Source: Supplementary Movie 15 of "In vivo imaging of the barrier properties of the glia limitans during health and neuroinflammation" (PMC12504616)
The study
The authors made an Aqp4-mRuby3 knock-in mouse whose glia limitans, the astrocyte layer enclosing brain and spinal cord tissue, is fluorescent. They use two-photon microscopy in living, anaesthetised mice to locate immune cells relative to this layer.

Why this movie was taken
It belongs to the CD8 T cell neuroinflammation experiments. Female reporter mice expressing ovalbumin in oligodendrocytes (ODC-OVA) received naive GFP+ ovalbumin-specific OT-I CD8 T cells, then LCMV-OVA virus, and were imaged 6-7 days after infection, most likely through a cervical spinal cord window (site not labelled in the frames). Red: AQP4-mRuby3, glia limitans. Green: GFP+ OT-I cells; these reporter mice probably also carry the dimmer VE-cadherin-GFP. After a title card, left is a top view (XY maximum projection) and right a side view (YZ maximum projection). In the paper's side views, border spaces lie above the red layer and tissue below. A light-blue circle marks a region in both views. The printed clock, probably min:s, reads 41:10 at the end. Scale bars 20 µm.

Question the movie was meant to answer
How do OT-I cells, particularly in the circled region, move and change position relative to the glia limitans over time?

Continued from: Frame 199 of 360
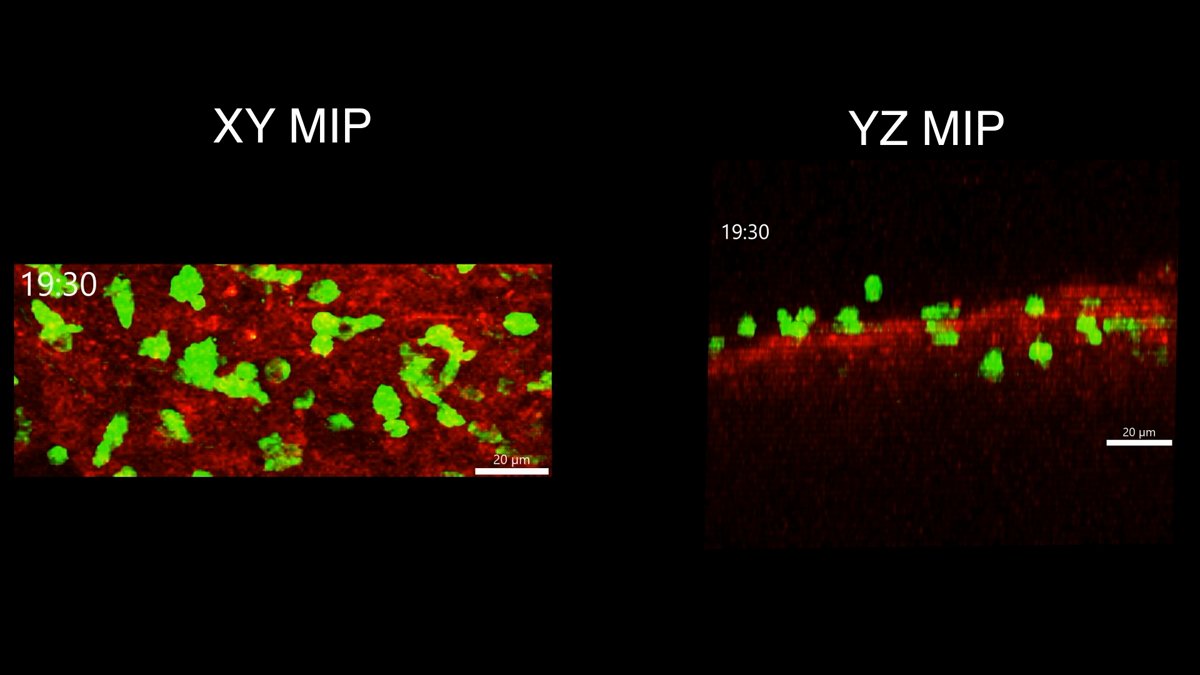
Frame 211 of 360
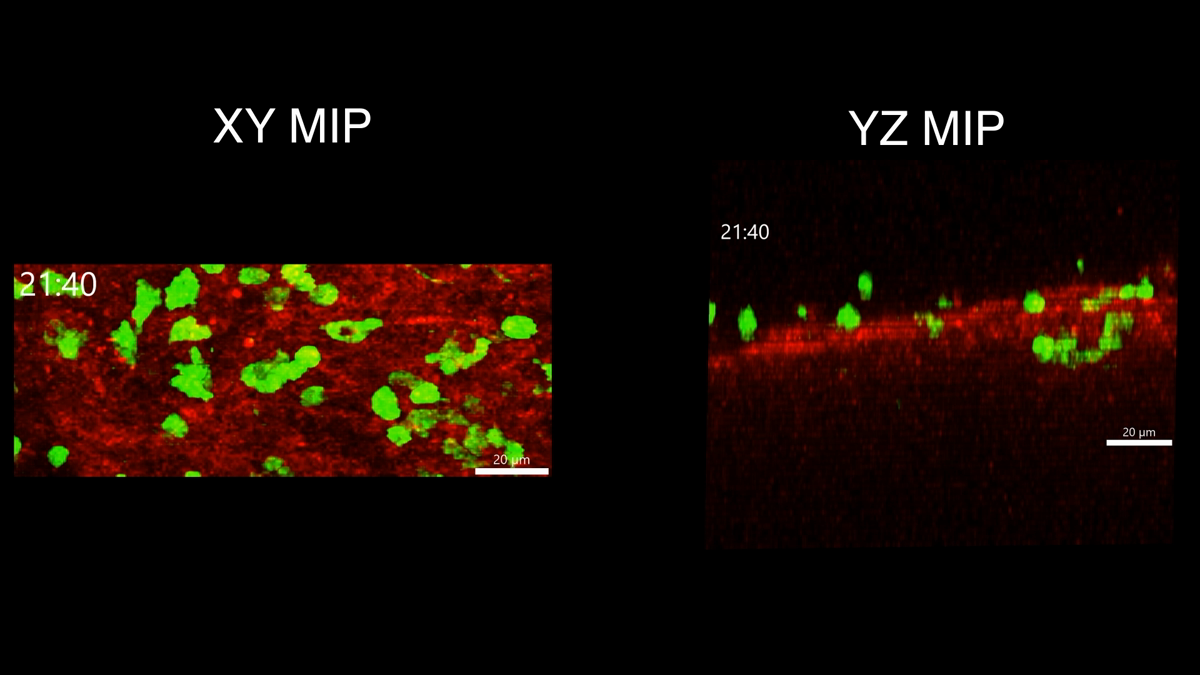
The OT-I cells regroup into a chain on the tissue side of the glia limitans, making this the largest gathering beneath the sheet so far. By 21:40 the chain runs from the compact tissue-side cell and curves up to the AQP4-mRuby3 band, and from above, dim, ragged cells crowd the matching region. Cells that lay in that band at 19:30 may have moved inward, but the deeper tissue-side body nearby has also vanished and may have crawled in to join them. Two minutes between volumes cannot separate these routes.

No crossing gains support elsewhere. The body that straddled the sheet farther along has shrunk to fragments in the band with nothing beneath; from above, its counterpart shrinks toward the edge of the imaged region, so it probably crawled out of view. The tall border-side cell has not returned as a full cell, and only a small GFP fragment lies near its former place.

The compact cell and the cell at the band's upper margin above it keep their places on their own sides, and the astrocyte sheet shows no lasting gap.

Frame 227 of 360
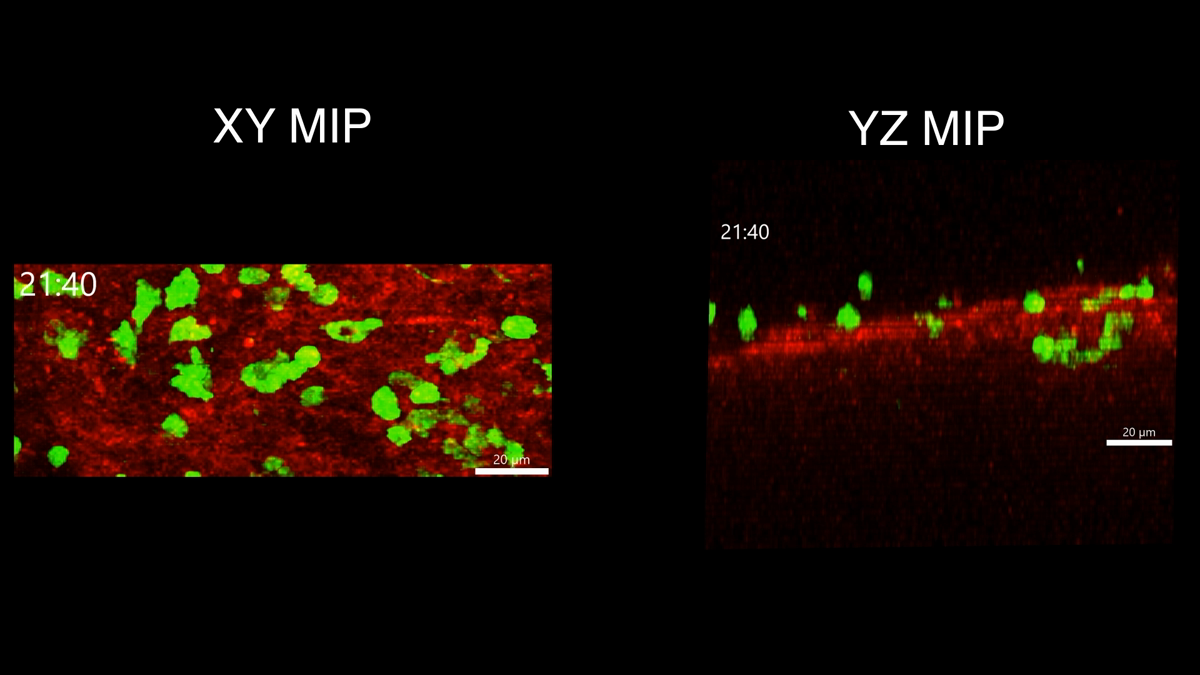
The OT-I cells and the glia limitans did not advance: the clock stays at 21:40 with the same volume held, so the stillness says nothing about arrest, and the tissue-side chain cannot be called stable.

The held view adds two points about location. One border-side T cell stands about 7 µm, nearly a cell diameter, clear of the AQP4-mRuby3 sheet, so in this projection it does not appear to rest on the endfeet. A cell has stood at nearly this spot in every volume since 13:00, so it is probably one cell held there for more than eight minutes by pial or arachnoid cells, matrix or other immune cells in the border space. Arrest in the border space therefore need not mean contact with the barrier.

The chain's curve beneath the sheet also raises an alternative to free tissue entry: T cells could be lined up along a penetrating vessel, in a perivascular space that has its own astrocyte boundary. No distinct AQP4 sleeve surrounds the chain here, so this remains a guess. A crossing is still not demonstrated.

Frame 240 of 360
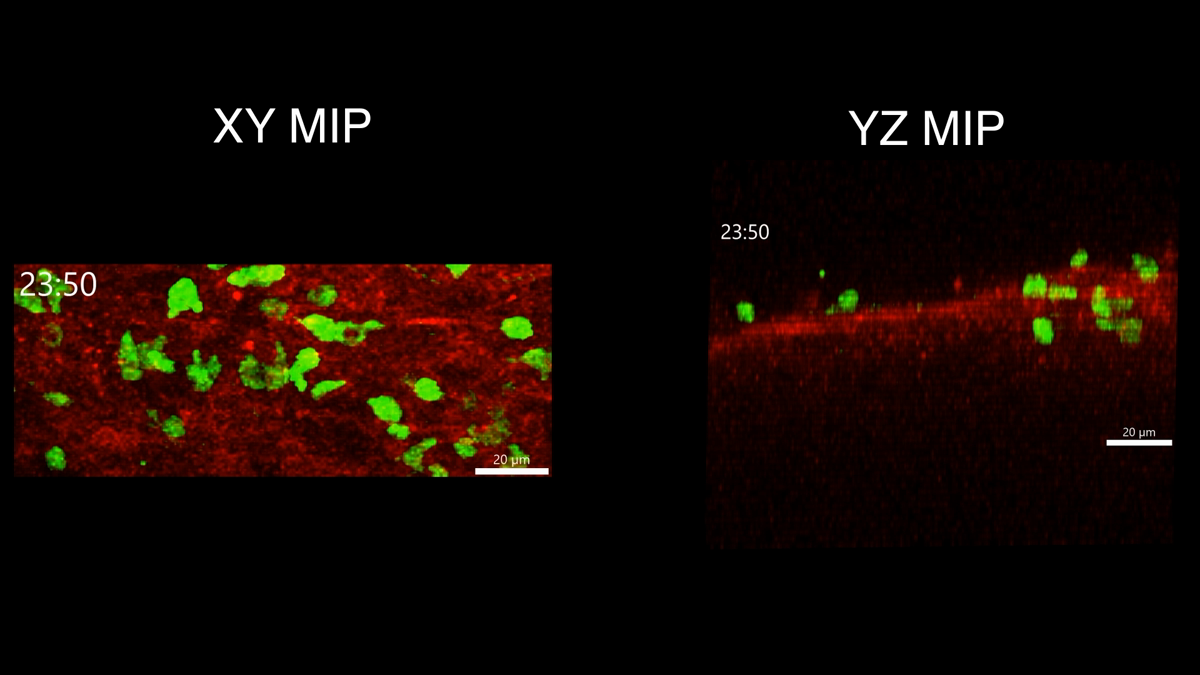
The OT-I gathering beneath the glia limitans disperses within one volume interval, so the tissue-side chain was a brief arrangement of motile cells. By 23:50 its linking bodies are gone, leaving the compact cell alone, while a separate cluster at the chain's far end runs from the AQP4-mRuby3 band to just below it. T cells could be climbing back toward the barrier, entering through it, or crawling sideways; the projection cannot separate these. Losing the chain so fast gives no support to the guess of a perivascular queue.

The compact cell and the cell above it rise together with the sheet, so this is tissue motion and both kept their sides. Other border-side cells also stay, but the one standing clear of the endfeet is no longer seen, while a full cell body replaces a small spot above the sheet near the cluster. From above, crawling cells now form a row of ragged, lobed shapes, probably protruding actively. The sheet shows no lasting gap, and no crossing can be traced.

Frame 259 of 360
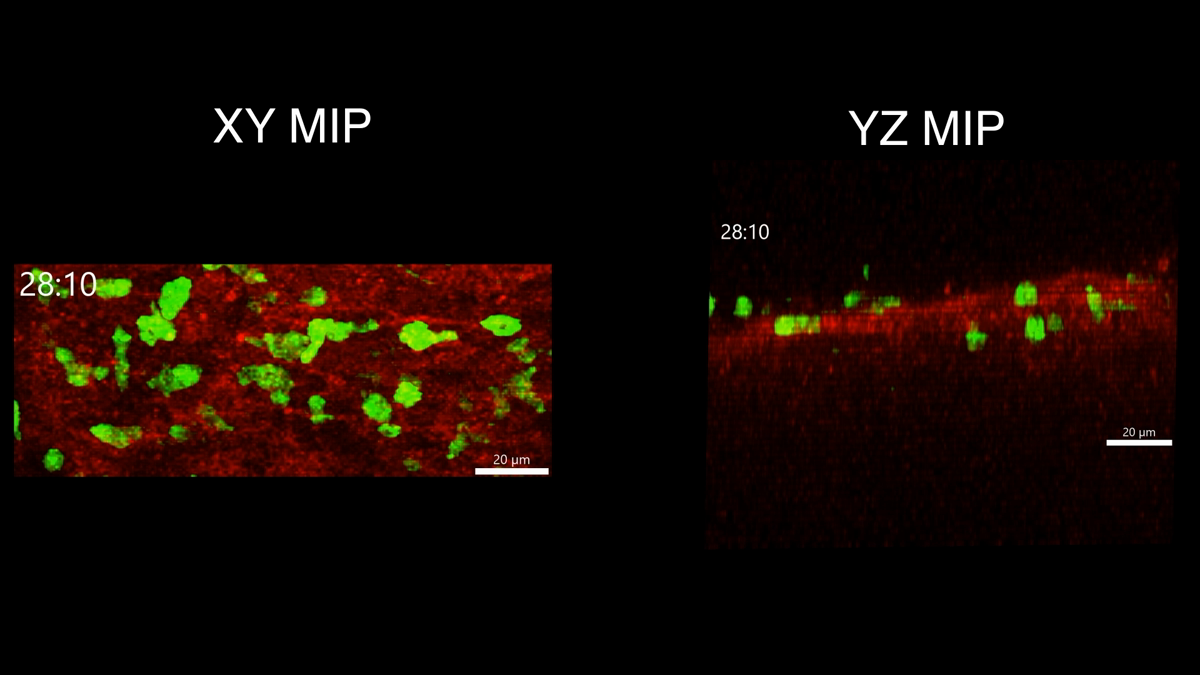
The OT-I cells turn over quickly on both faces of the glia limitans, and a T cell takes up position beneath it. A small body appears on the tissue side at 26:00, apart from the compact cell, and is still there at 28:10 with about the same size and depth relative to the AQP4-mRuby3 sheet. It may have entered between volumes, but no body links it to the border face, so crawling within tissue fits equally well.

The cluster near the shallower end draws up into the AQP4 band by 26:00, then shrinks to a narrow, tapered body and dim fragments. This favours movement back toward the barrier, or sideways departure, over stable tissue entry. At the opposite end, flattened cells now lie in the band where none lay at 26:00, possibly crawling on the endfeet or pressing between them.

The compact cell and the cell at the band's upper margin above it hold their sides, in contrast to the turnover around them. From above, one ragged cell becomes a thin spindle, as expected of crawling. The sheet shows no lasting gap, and no crossing is traceable.

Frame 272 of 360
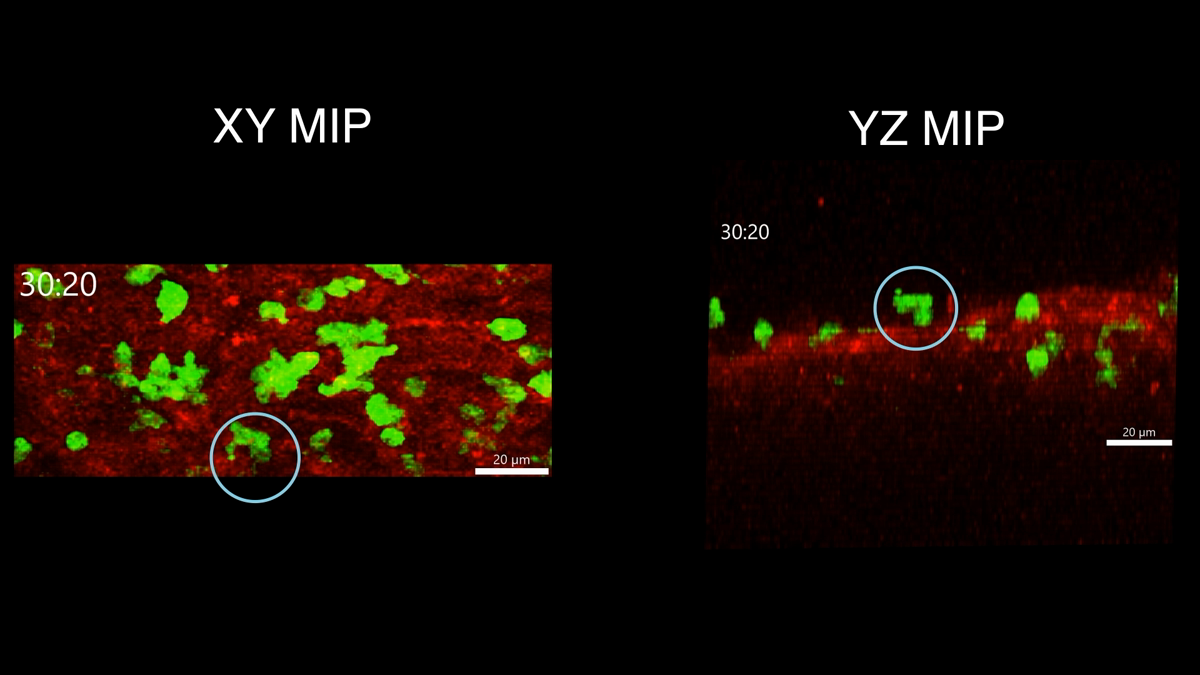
An irregular, branched OT-I cell, the one the authors circle, arrives on the border side of the glia limitans and gives the crossing question a defined starting point. In the side view its body lies above the AQP4-mRuby3 sheet, with a lower arm reaching close to it. From above, no cell occupied this site at 28:10, so it probably crawled in along the border space or from beyond the nearby imaging edge. The forked outline suggests active protrusion, perhaps probing the endfeet, but contact is not resolved and it has not entered.

Elsewhere, bodies now extend below the sheet near its shallower end, by inward movement or crawling within tissue. The small tissue-side body seen at 28:10 is gone; a small body lies in the band instead, possibly the same cell moving outward. The compact cell and the cell above it stand about 14–15 µm apart in depth, their usual spacing after a closer approach at 28:10 that was probably tissue motion during the scan, so both still count as arrested. The sheet shows no obvious gap.

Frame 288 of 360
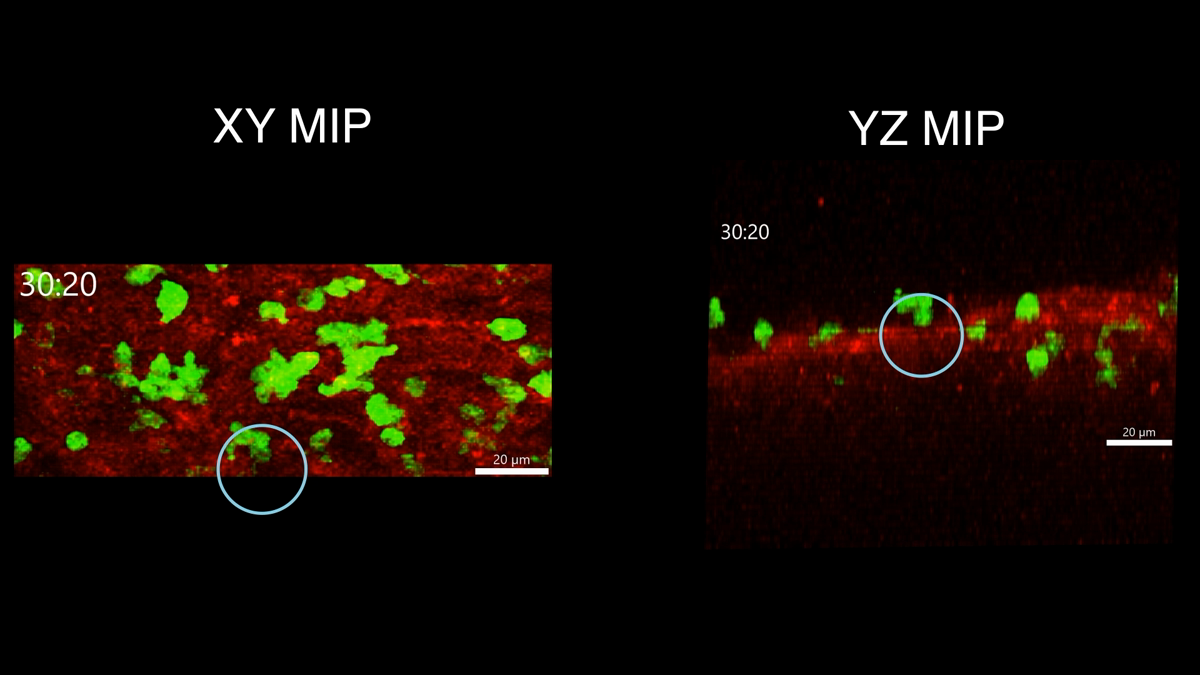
The circled OT-I cell has not moved toward the tissue: the clock holds at 30:20 with the same volume. Only the authors' circle slides, in the side view from the cell down onto the AQP4-mRuby3 sheet and the tissue just below. It probably anticipates where they place this cell next, but it is not evidence of descent.

The held view fixes the starting state. The cell body is still on the border side, and its lower arm ends at or just above the endfeet, so a T cell probing the barrier remains possible but contact is unresolved. The thin, beaded GFP line along the border face, on the side where the sheet runs deeper, should not be read as a T-cell process reaching into the sheet. A line like it has appeared at nearly this place in most volumes since 0:00, so it is probably a fixed structure. VE-cadherin-GFP at the junctions of leptomeningeal cells, which other work finds in both the arachnoid and pia [PMC10511632], or a collagen fibre would fit. No cell body lies directly beneath the circled cell, which would make a new one there informative.

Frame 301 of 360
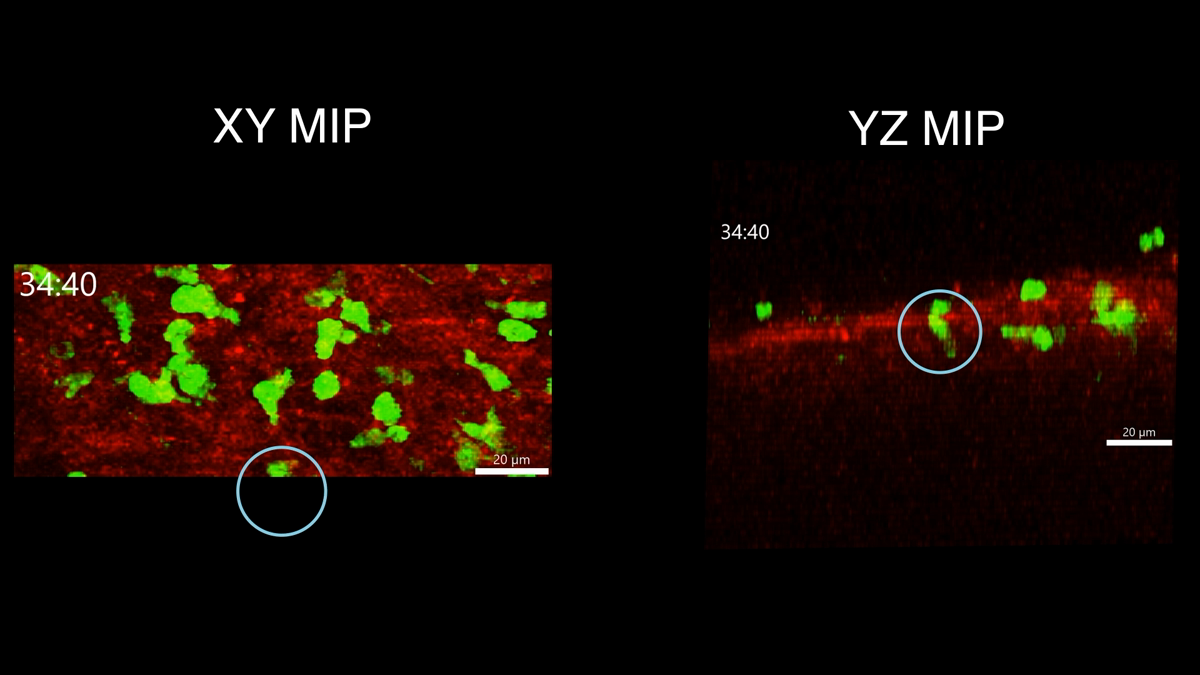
Part of the circled OT-I cell now probably reaches through the glia limitans, the best crossing candidate so far, although a neighbour muddies the view. At 30:20 its body stood on the border face; by 32:30 a ragged, flattened body lies at the same site within the AQP4-mRuby3 band; by 34:40 a narrow, bent body spans the band, its lower end in the tissue. A T cell that spreads on the endfeet, then pushes a leading protrusion inward and drags its nucleus after it, would follow this sequence, and fits about four minutes.

The bent body is probably not one cell. The side view covers only the strip of tissue, roughly 15–20 µm wide, nearest the imaging edge. In that strip at 34:40 the top view shows two separate signals at the same position along the sheet: the circled cell, cut by the edge, and the tip of a crawling neighbour. The neighbour's tail was the small body just above the band at 32:30, so it probably supplies the upper lobe now. The circled cell would then be the lower part, in the band and tissue. No gap is resolved away from the cells, so any opening is local. Elsewhere, the large T-cell cluster seen from above at 32:30 has partly broken up by 34:40.

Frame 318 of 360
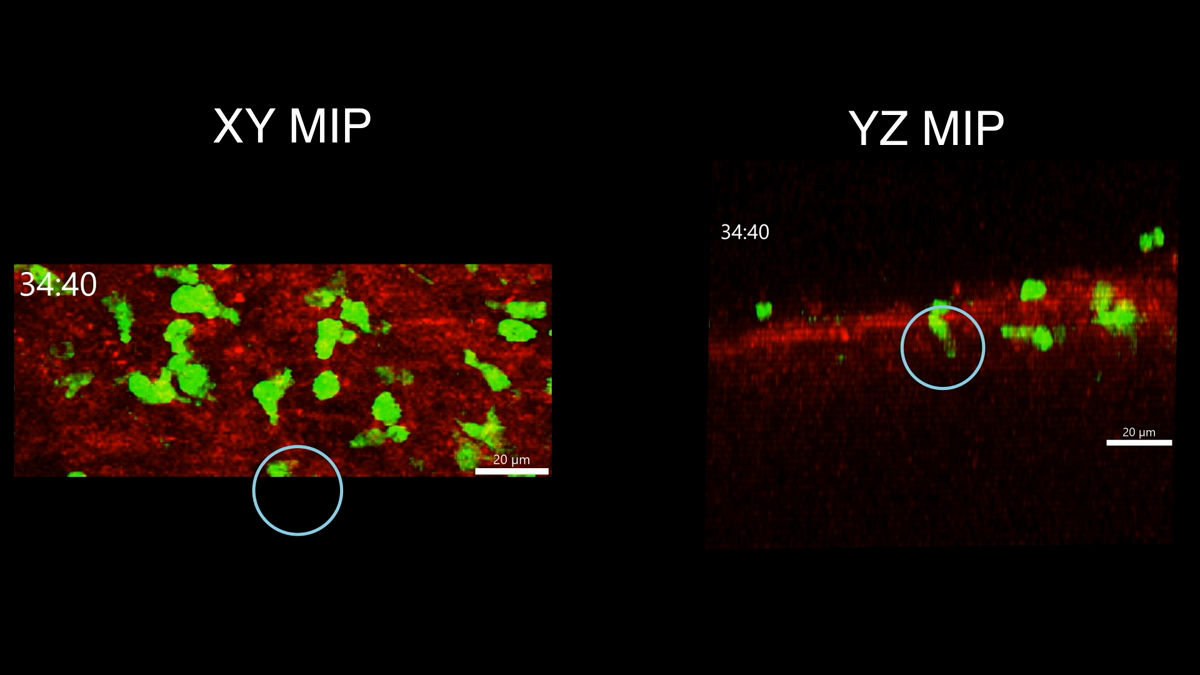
The circled OT-I cell and the glia limitans have not advanced: the clock holds at 34:40 with the same volume, and only the authors' circle slides deeper into the tissue. That probably anticipates the cell's next position and is not evidence of descent.

The held view allows two readings. The signal is stretched over about 17 µm, with a broader, brighter upper lobe at and just above the AQP4-mRuby3 sheet and a thinner, dimmer lower part in the tissue. If this were one cell moving inward, the upper lobe would probably still hold the nucleus, the bulkiest part to squeeze between endfeet, while a leading protrusion had already gone through. From above, however, the neighbour's tip and the circled cell lie apart at this position along the sheet, so the upper lobe is more probably the neighbour, and the circled cell may already lie mostly in the band and tissue. No nuclear label can decide this, and part of the dimming could come from depth. The circled cell is also cut by the imaging edge, so its full volume is not captured.

A body wholly beneath the sheet at the circled cell's own position in the top view would support completed entry; a return above the sheet would indicate probing.

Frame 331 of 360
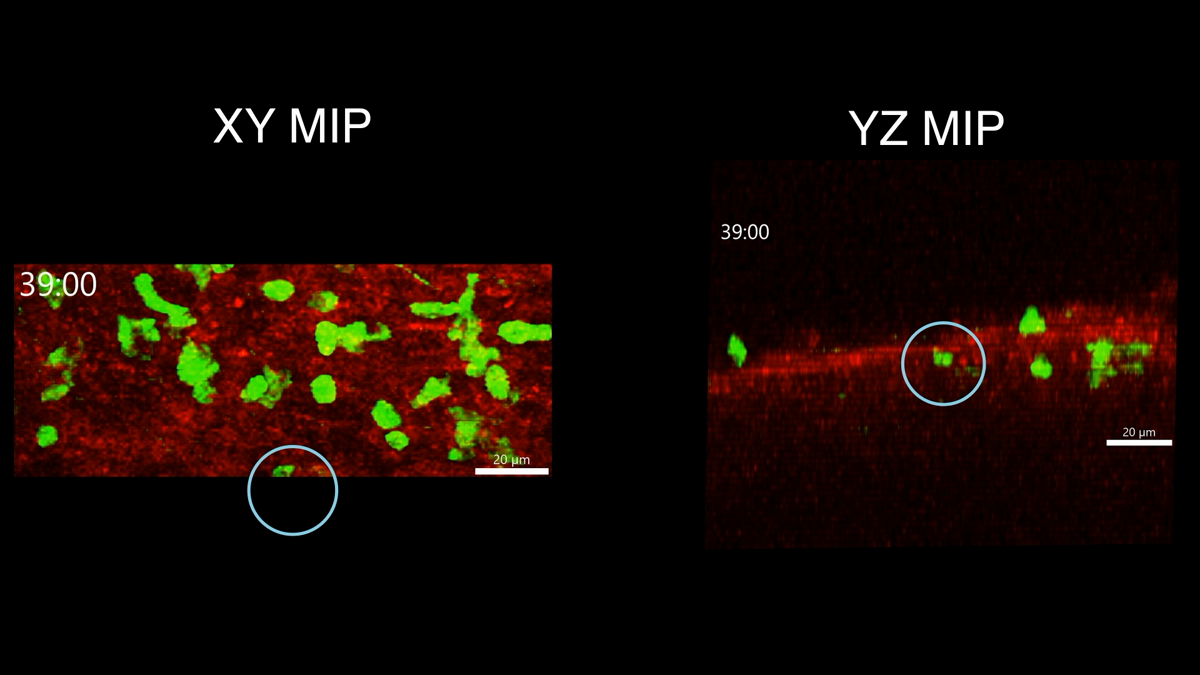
The circled OT-I cell is lost behind a neighbour and the imaging edge at 36:50, then a body reappears at its site on the tissue side of the glia limitans. At 36:50 the compact body in the AQP4-mRuby3 band is probably not the circled cell. From above, the only bright T cell at that position is the elongated neighbour, which has crawled farther into the imaged strip, while the edge where the circled cell lay at 34:40 holds no bright body. The compact shape therefore does not show a protrusion being pulled back. Dim GFP signal also lies beneath the sheet next to it, matching faint fragments within the authors' circle from above; it could be part of the circled cell already in the tissue, or another cell.

By 39:00 the neighbour has withdrawn from this strip. A small body sits at the band's tissue-side margin, with dim fragments beside it and nothing on the border face above, and from above it matches a sliver cut by the imaging edge at the same place as at 34:40. That favours the circled cell being on the tissue side, but it was not followed through 36:50, so replacement remains possible.

Elsewhere, several border-side cells seen at 36:50 have left by 39:00, and no lasting gap marks the sheet.

